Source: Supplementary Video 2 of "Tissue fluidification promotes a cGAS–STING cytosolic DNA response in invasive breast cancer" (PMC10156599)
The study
The authors grow human breast epithelial cells as densely packed monolayers, change their state by inducing the small G protein RAB5A (a regulator of endosomes) with doxycycline, or by other treatments, and examine cell motion, nuclei and gene expression.

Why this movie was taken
It compares two treatments, alone and combined, in monolayers of MCF10.DCIS.com cells (a model of ductal carcinoma in situ). Four labelled panels, left to right: CTR (control), CTR+Hypotonic, RAB5A, RAB5A+Hypotonic. Hypotonic means medium diluted 1:1 with water containing 1 mM CaCl2 and 1 mM MgCl2. Red is mCherry-H2B, a histone marker of nuclei. The first frame also has a grey layer, probably transmitted light; the last frame is red only, so the file may hold two consecutive sequences, which is not confirmed. Pictures every 15 min over 48 h; no clock is printed. The caption gives the scale bar as 150 µm, but it looks only about two to three nuclei long, so treat that value with caution.

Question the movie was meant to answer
How do cells in a dense monolayer move under each of the four conditions, and do the conditions differ?

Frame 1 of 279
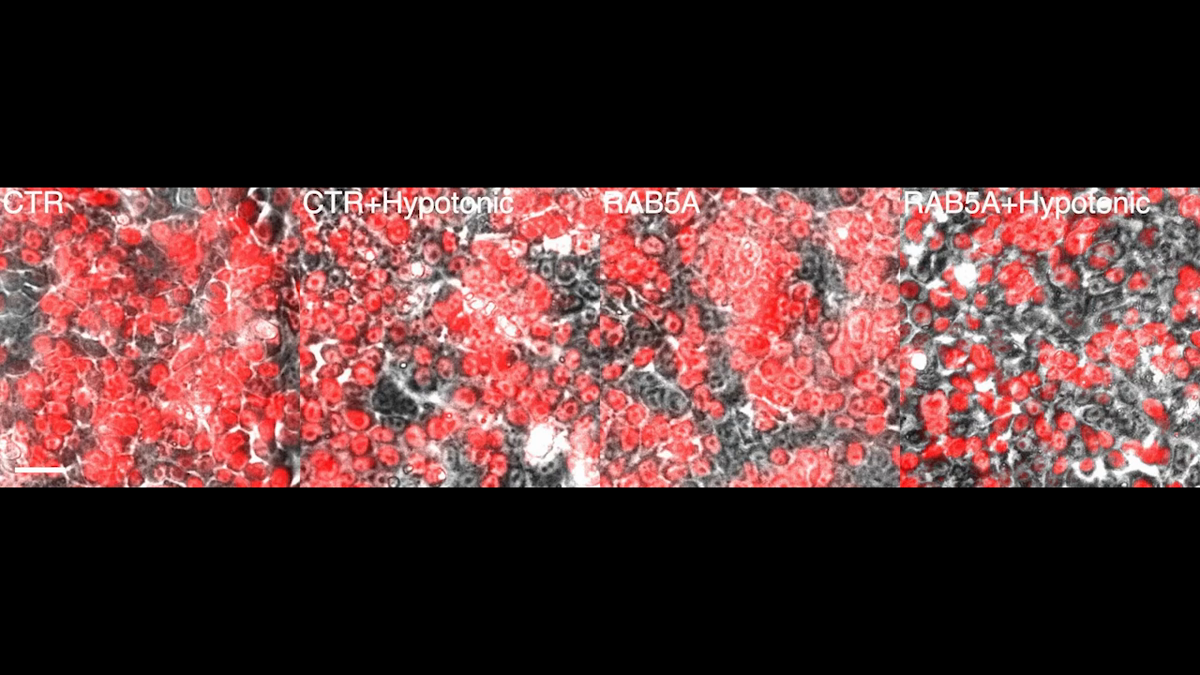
These MCF10.DCIS.com cells form a crowded epithelial sheet in which cadherin junctions couple neighbours and actomyosin and substrate adhesions drive movement. In dense epithelia, crowding and coupling usually arrest cells in a jammed state. RAB5A drives early endosome formation and fusion. In earlier work, raising it in dense, arrested sheets reawakened collective, flocking motion with long, straight cell paths (reviewed in PMC12442610), and faster turnover of junctional and signalling receptors is thought to contribute. Hypotonic medium pulls water into cells, which should swell them and tense their membranes and nuclei until volume regulation compensates; the added calcium helps preserve cadherin adhesion, although nutrients and growth factors are diluted too. The experiment asks whether either stress mobilises the sheet, and whether together they do more.

At the start, all four monolayers are densely populated, with rounded to oval mCherry-H2B nuclei crowded together and in places overlapping, perhaps because cells pile up. Darker spots inside many nuclei are probably nucleoli, which hold little chromatin. The RAB5A+Hypotonic sheet seems to have fewer labelled nuclei, but the grey layer can hide dim ones and its unlabelled areas also contain cells, so density cannot be compared from this view. Bright clefts may be gaps or optical halos at cell borders. One frame cannot reveal motion, and the time since each treatment began is not given.

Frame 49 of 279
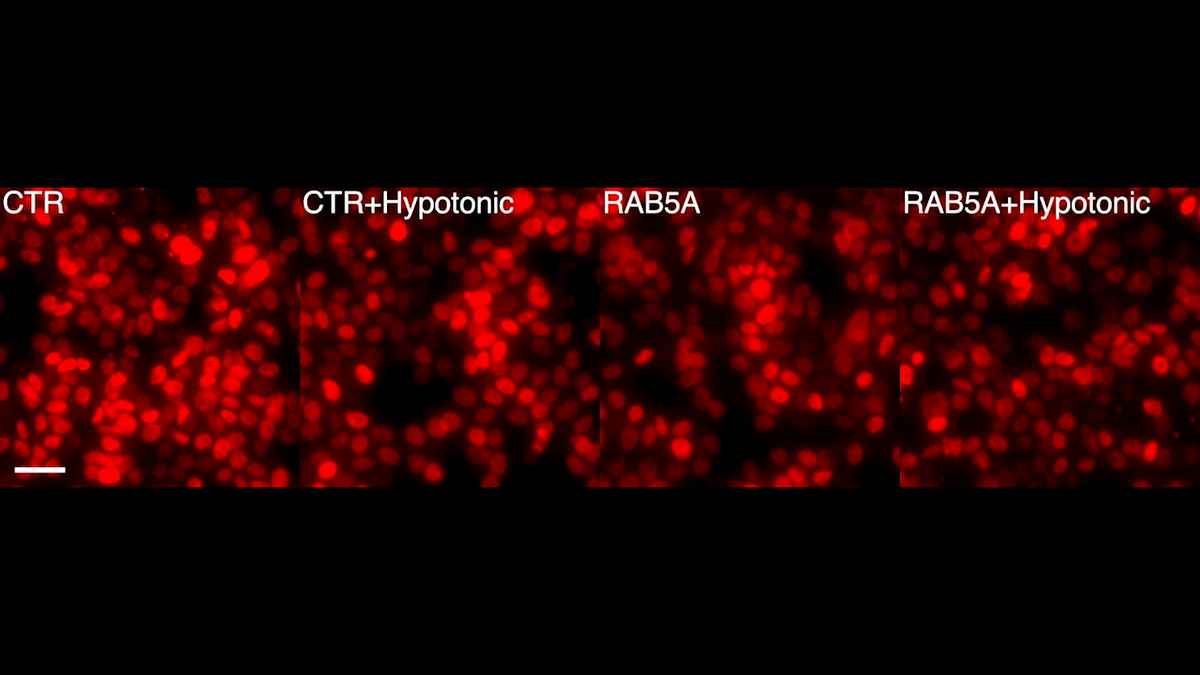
The four sheets show no movement yet, because the opening is a single moment held on screen. Individual mCherry-H2B nuclei keep the same positions and neighbours as at the start, including the small group beside the unlabelled patch in the RAB5A sheet, and now only the transmitted-light layer has gone. Even a jammed epithelium jiggles, divides and changes shape over hours, so this stillness says nothing about arrest, and none of these frames counts as elapsed time.

The H2B signal alone shows that the cells are a mosaic, with very bright nuclei beside dim ones. This probably reflects differences in reporter expression, though chromatin compaction and DNA content may contribute. The dark patches hold unlabelled or very dim cells, so they are not holes into which neighbours must migrate. Blurred, overlapping nuclei support some piling up.

With the dim nuclei now visible, the four sheets carry similar numbers of labelled nuclei, roughly 100 to 115 each, so they start from comparable labelled density.

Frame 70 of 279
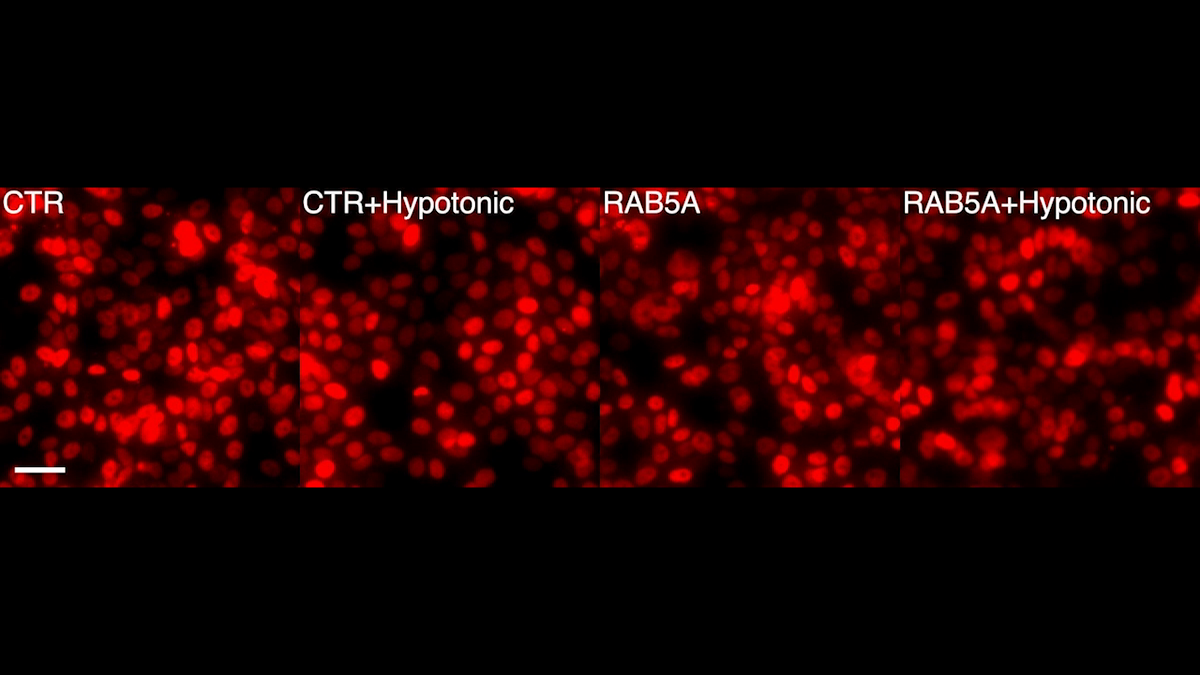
The sheets are now moving, over about four hours. In CTR+Hypotonic, the crowded H2B-bright cluster first loosens: overlapping nuclei separate into distinct ovals. The group then drifts about one to two nuclear lengths toward a formerly dark patch. The brightest nucleus and those beneath it keep roughly the same order, so these neighbours travel together with little mixing, as expected if junctions still couple them. The few isolated nuclei that can be followed keep nearly the same area, so the loosening is more likely cells sliding out of a pile than fresh swelling; swelling before the movie began cannot be excluded.

In RAB5A, a bright, blurred cluster also shifts by about a nuclear length and labelled nuclei enter part of a dark area, so the cells there are rearranging. Nuclei shift in the other two sheets as well, but a bright CTR group stays near its starting place, as does a band of nuclei in RAB5A+Hypotonic. A CTR nucleus condenses and splits into two bars, so crowding has not stopped division.

Typical net travel is still similar, just over one nuclear length in RAB5A and a little less in the other three, so no additive effect is evident yet.

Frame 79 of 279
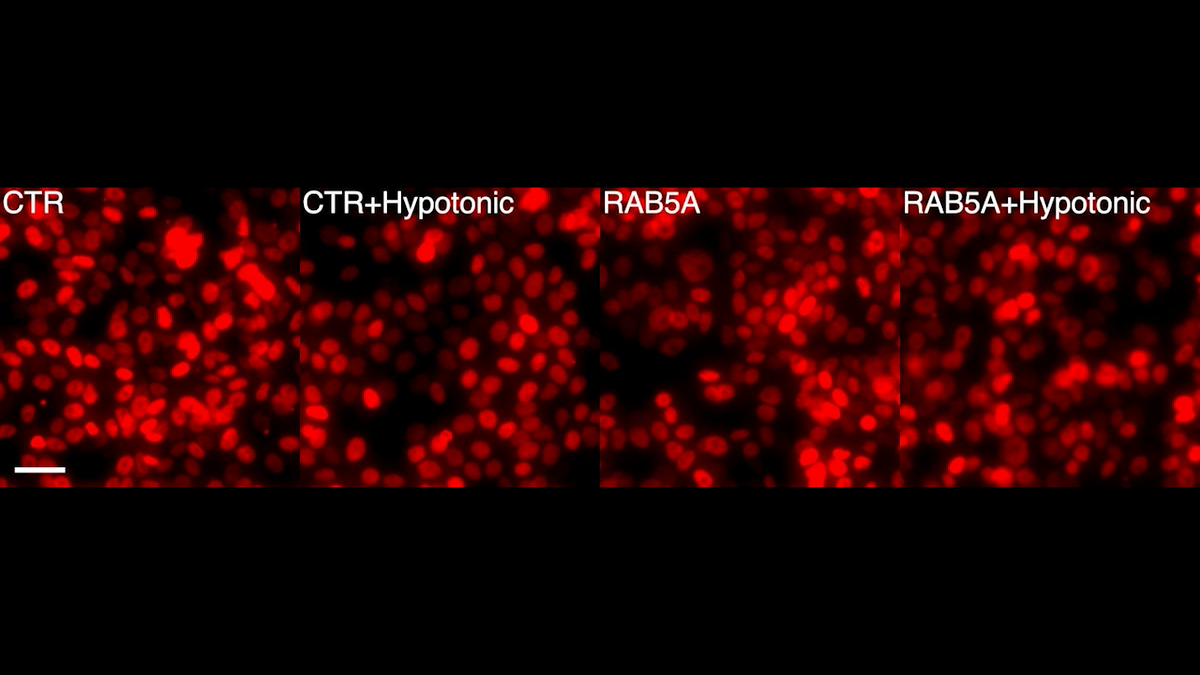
The CTR+Hypotonic cells keep flowing as a connected sheet. The brightest H2B nucleus and those around it move steadily about one nuclear length in the same direction, and neighbouring nuclei fill the small dark gap ahead. They rotate and change spacing yet mostly keep their neighbours, as expected if junctions transmit pulling forces while cells crawl. A small, irregular H2B-bright body beside an ordinary nucleus is probably condensed chromatin from a dying or dividing cell.

RAB5A+Hypotonic now rearranges strongly. The arc of bright nuclei bunches and breaks up, and the band that had been nearly stationary shifts by about a nuclear length. RAB5A alone is just as mobile: its cells drift together by a little over one nuclear length while blurred clusters loosen into distinct nuclei, probably as piled-up cells slide apart. The bright upper groups in CTR hardly travel and typical nuclei there move only about half a length, although the lower cluster spreads out, so the control is slow but not frozen. Each treatment therefore now mobilises the sheet by a similar amount, and the combination does not yet add to either.

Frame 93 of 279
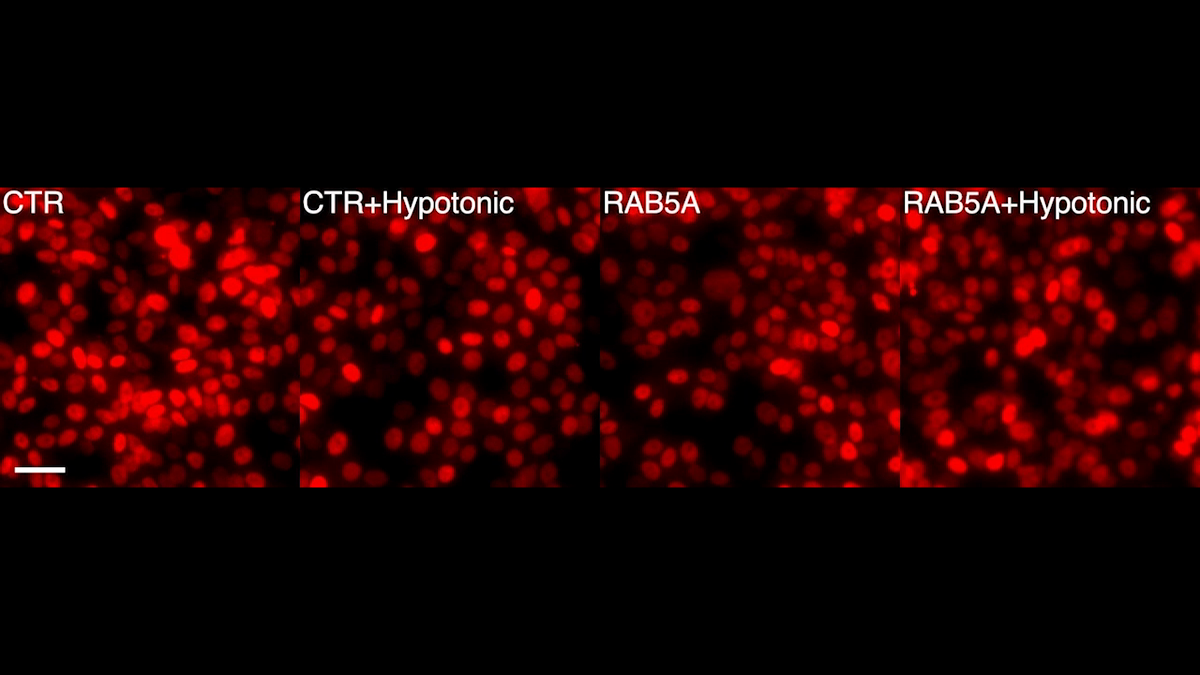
The RAB5A+Hypotonic sheet is now streaming as well as rearranging. An H2B-bright cluster, a bright nucleus behind it and a ring-like nucleus beside it all travel roughly two to three nuclear lengths in broadly the same direction. This suggests that crawling and junctional pulling are aligned across many cells. Coupling still allows slippage: of three bright neighbours, two press into an overlapping pair while the third moves ahead and separates.

RAB5A cells also flow, by about one nuclear length. The bright cluster disperses, a nearby pair drifts more than a nuclear length, and the dark patch is reshaped as labelled cells enter it. CTR+Hypotonic cells shift about one nuclear length back the way they had come, with the brightest nucleus keeping most of its neighbours, so this sheet is mobile but does not hold a direction. CTR nuclei mainly jostle and rotate around nearly fixed positions, consistent with crowded cells caging one another.

Displacement is now largest with both treatments. Faster receptor and junction turnover might combine with osmotic swelling, but nuclei report neither, and one field cannot establish additivity.

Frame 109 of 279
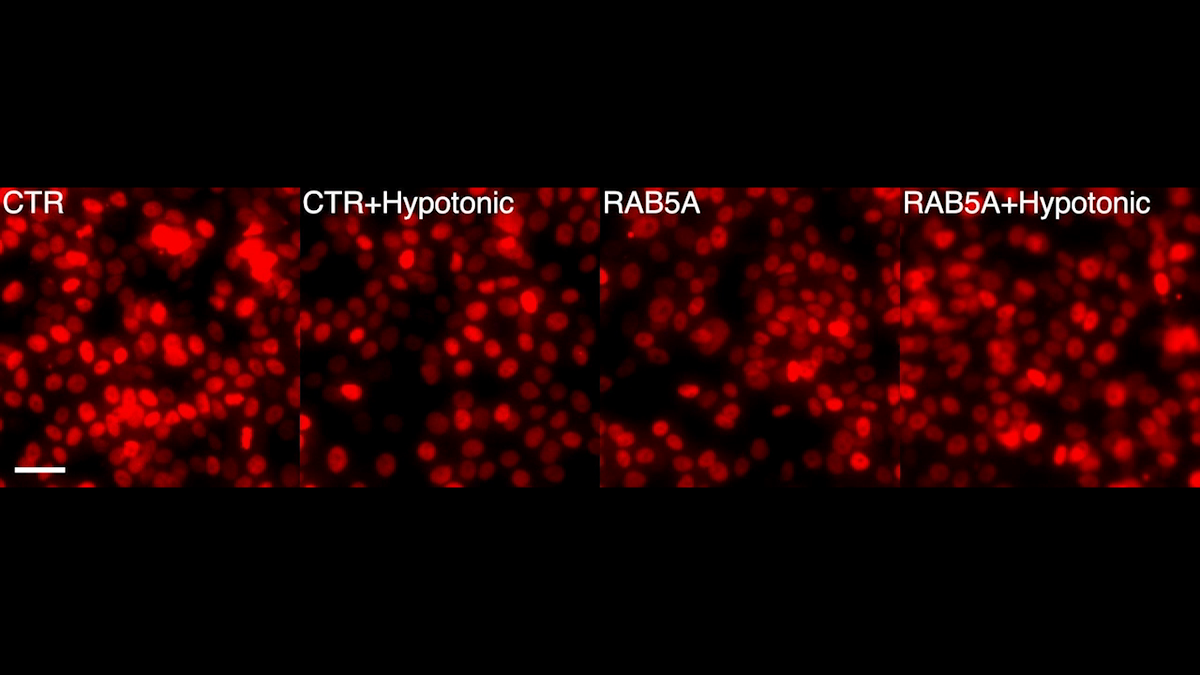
The RAB5A+Hypotonic sheet continues to stream fast, now clearly faster than the others. Its overlapping bright H2B pair travels about four to five nuclear lengths in a steady direction, and the dark patch ahead moves with the flow while nuclei fill in behind it. This suggests that unlabelled cells are carried along too. The cluster opens, bunches and changes partners, so junctions probably hold cells together while letting them slip.

CTR+Hypotonic moves much less: a bright nucleus beside the dark patch drifts about one nuclear length. RAB5A cells reorganise locally, with labelled nuclei crowding around a bright pair that hardly travels and others entering the lower dark area. Thus neither single treatment matches the combined flow here, though synergy would need replicate measurements.

CTR cells stay caged, and one upper group compresses into a blurred pile, probably from local pushing without escape. A narrow, bright H2B rod there may be a metaphase plate, suggesting division continues.

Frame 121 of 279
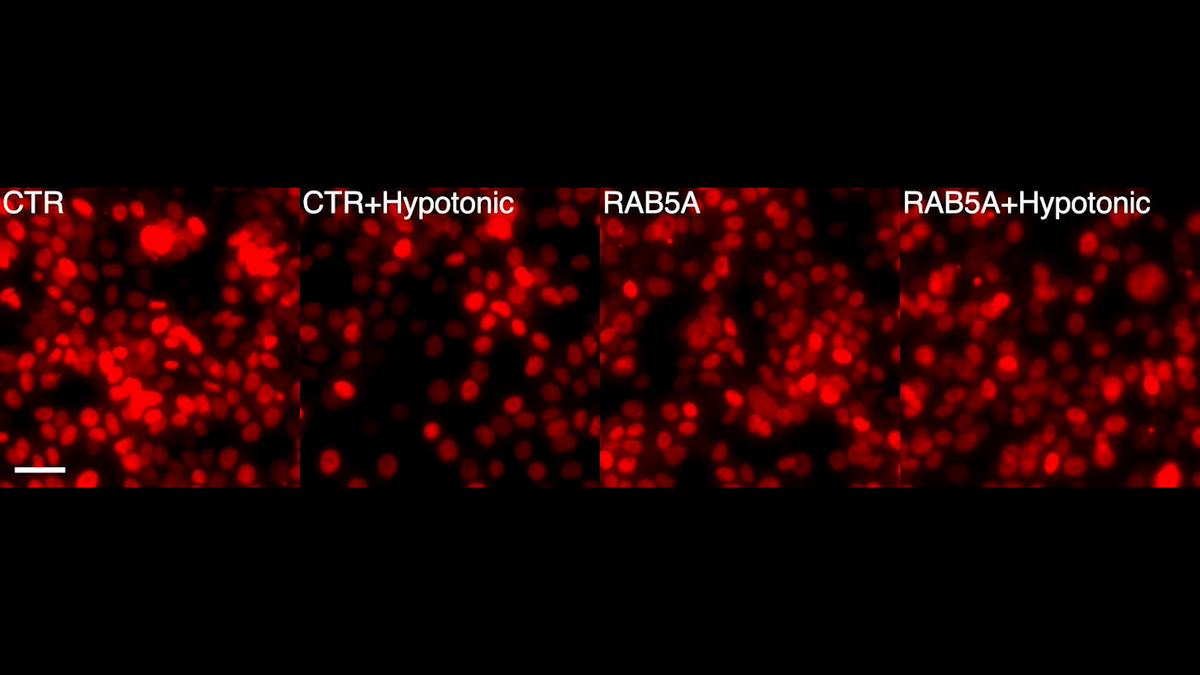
The RAB5A+Hypotonic sheet keeps streaming as a whole, now near its fastest, and the flow is quickest at its far side. A dense H2B-bright cluster there travels about seven nuclear lengths in two and a half hours. A bright nucleus behind it moves about five in the same direction, turning on its axis, and a nearby speck, probably a chromatin fragment or debris, is carried along. Two neighbours briefly overlap, then separate side by side and keep moving. Their coupling therefore seems strong enough to align crawling yet loose enough to allow slip, probably through junction remodelling.

RAB5A alone also streams, more slowly. Cells on one side of the sheet flow together by up to about three nuclear lengths, typically two, and press into slower neighbours on the other side, which packs them into a broad cluster. CTR+Hypotonic cells travel under one length and bunch together while an isolated bright nucleus hardly moves. In CTR the upper piles stay put, although the lower group compacts and a patch without bright nuclei appears beside it, so caging is not absolute.

The CTR rod splits within about 15 minutes into two parallel bars, confirming metaphase followed by anaphase; a second plate beside it splits too, so crowding has not stopped division.

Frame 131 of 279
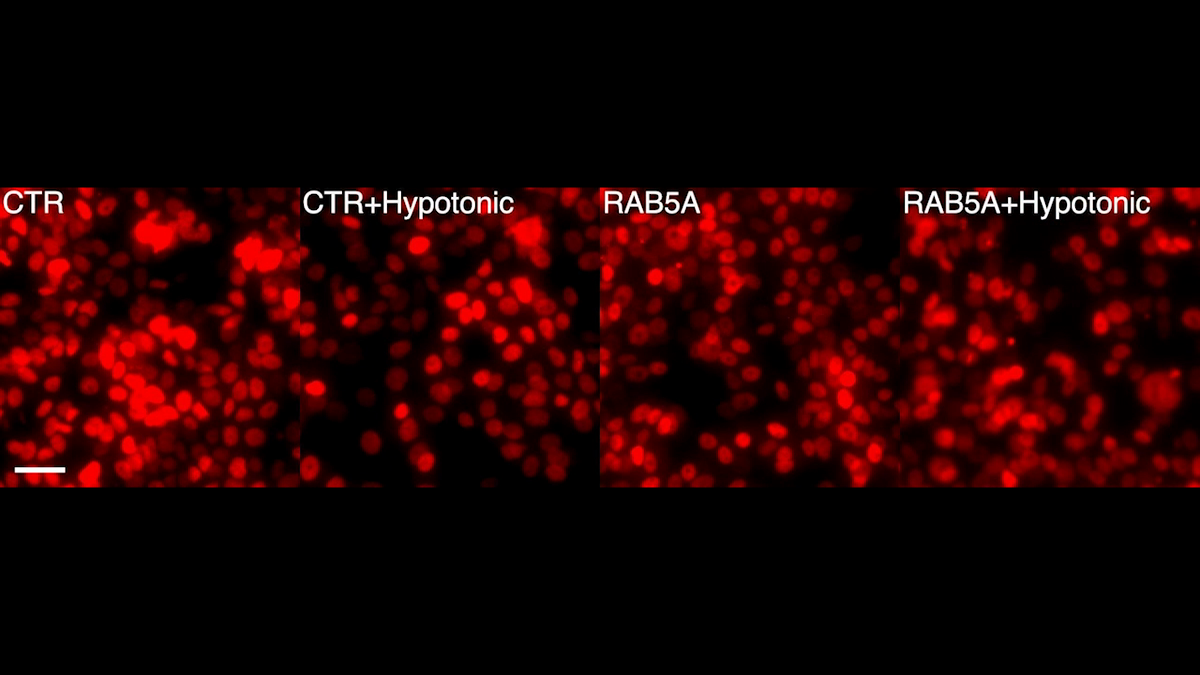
The RAB5A+Hypotonic sheet keeps streaming in one direction. A giant H2B-labelled nucleus, about twice as wide as its neighbours, is carried about six ordinary nuclear lengths, with the dark patch ahead travelling alongside. Its size holds steady and faint grooves cross it, so it is probably polyploid, lobed or several overlapping nuclei, rather than a sign of acute osmotic swelling. Nearby nuclei bunch into blurred arcs and pairs and then separate, and a small bright speck closes in on the giant. Cells therefore share a direction but differ in speed, as expected if coupling aligns crawling without locking neighbours together.

RAB5A cells also keep flowing together, by about one and a half nuclear lengths in two hours, and as they do their broad cluster loosens. CTR+Hypotonic cells drift by one to two lengths, and the isolated nucleus that hardly moved earlier now joins them, so this sheet moves intermittently. CTR's upper piles remain caged, while neighbours refill its lower gap, showing local exchange without long-range flow. Chromatin condenses into plates that thin or split in RAB5A and CTR+Hypotonic, so cells still divide under either single treatment.

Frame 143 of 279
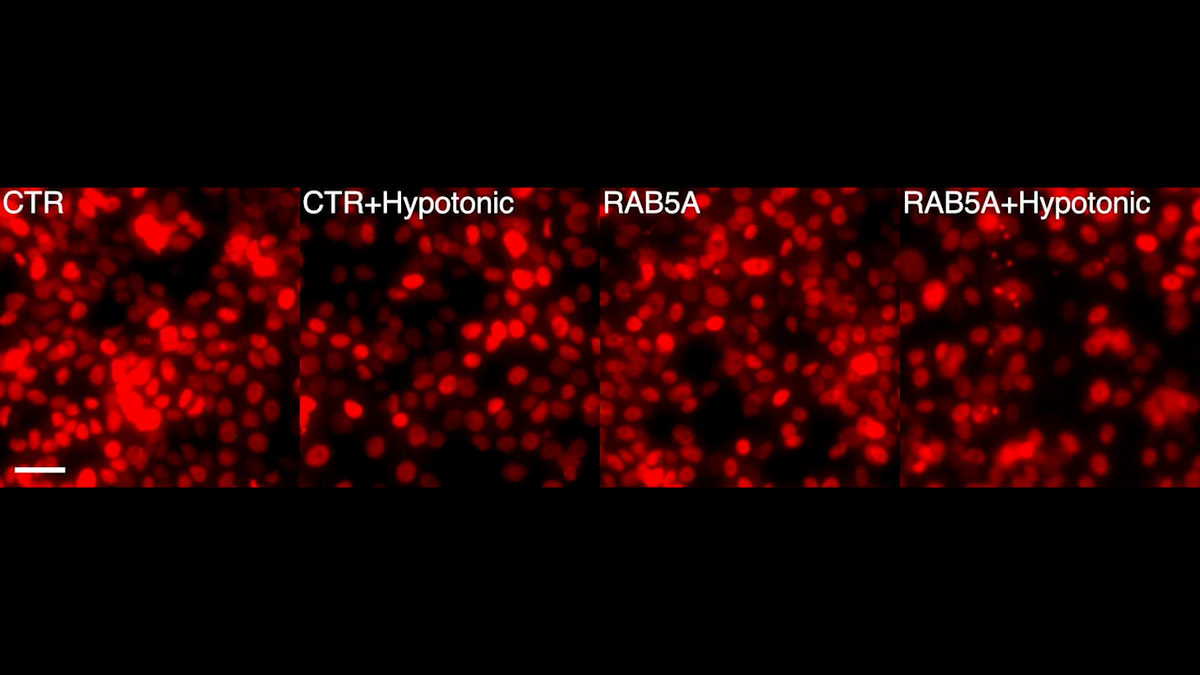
The RAB5A+Hypotonic sheet still streams, but less evenly than before. An overlapping bright H2B pair travels about four nuclear lengths, slows midway and loses its early sideways drift. Nuclei ahead and behind bunch with it into a dense bar, while the giant nucleus shifts little after its first move. Neighbours probably retune their crawling directions locally, so stresses pile cells up where flow slows. Several small, bright bodies now lie among these nuclei, some carried in by the flow. They are probably apoptotic chromatin fragments, hinting at some cell death without showing its cause.

RAB5A cells keep streaming from one side of their sheet, typically by one and a half to two nuclear lengths, which splits the dark area as labelled cells invade it, while a crowded group in their path persists. CTR+Hypotonic cells drift about one to two lengths, their cluster opens out, and nuclei enter the dark area beside it. CTR remains caged: one upper pile loosens and the lower group compacts into a brighter heap, suggesting local squeezing without net flow. Cells divide even so: new metaphase plates appear in CTR, and one in CTR+Hypotonic separates into parallel bars.

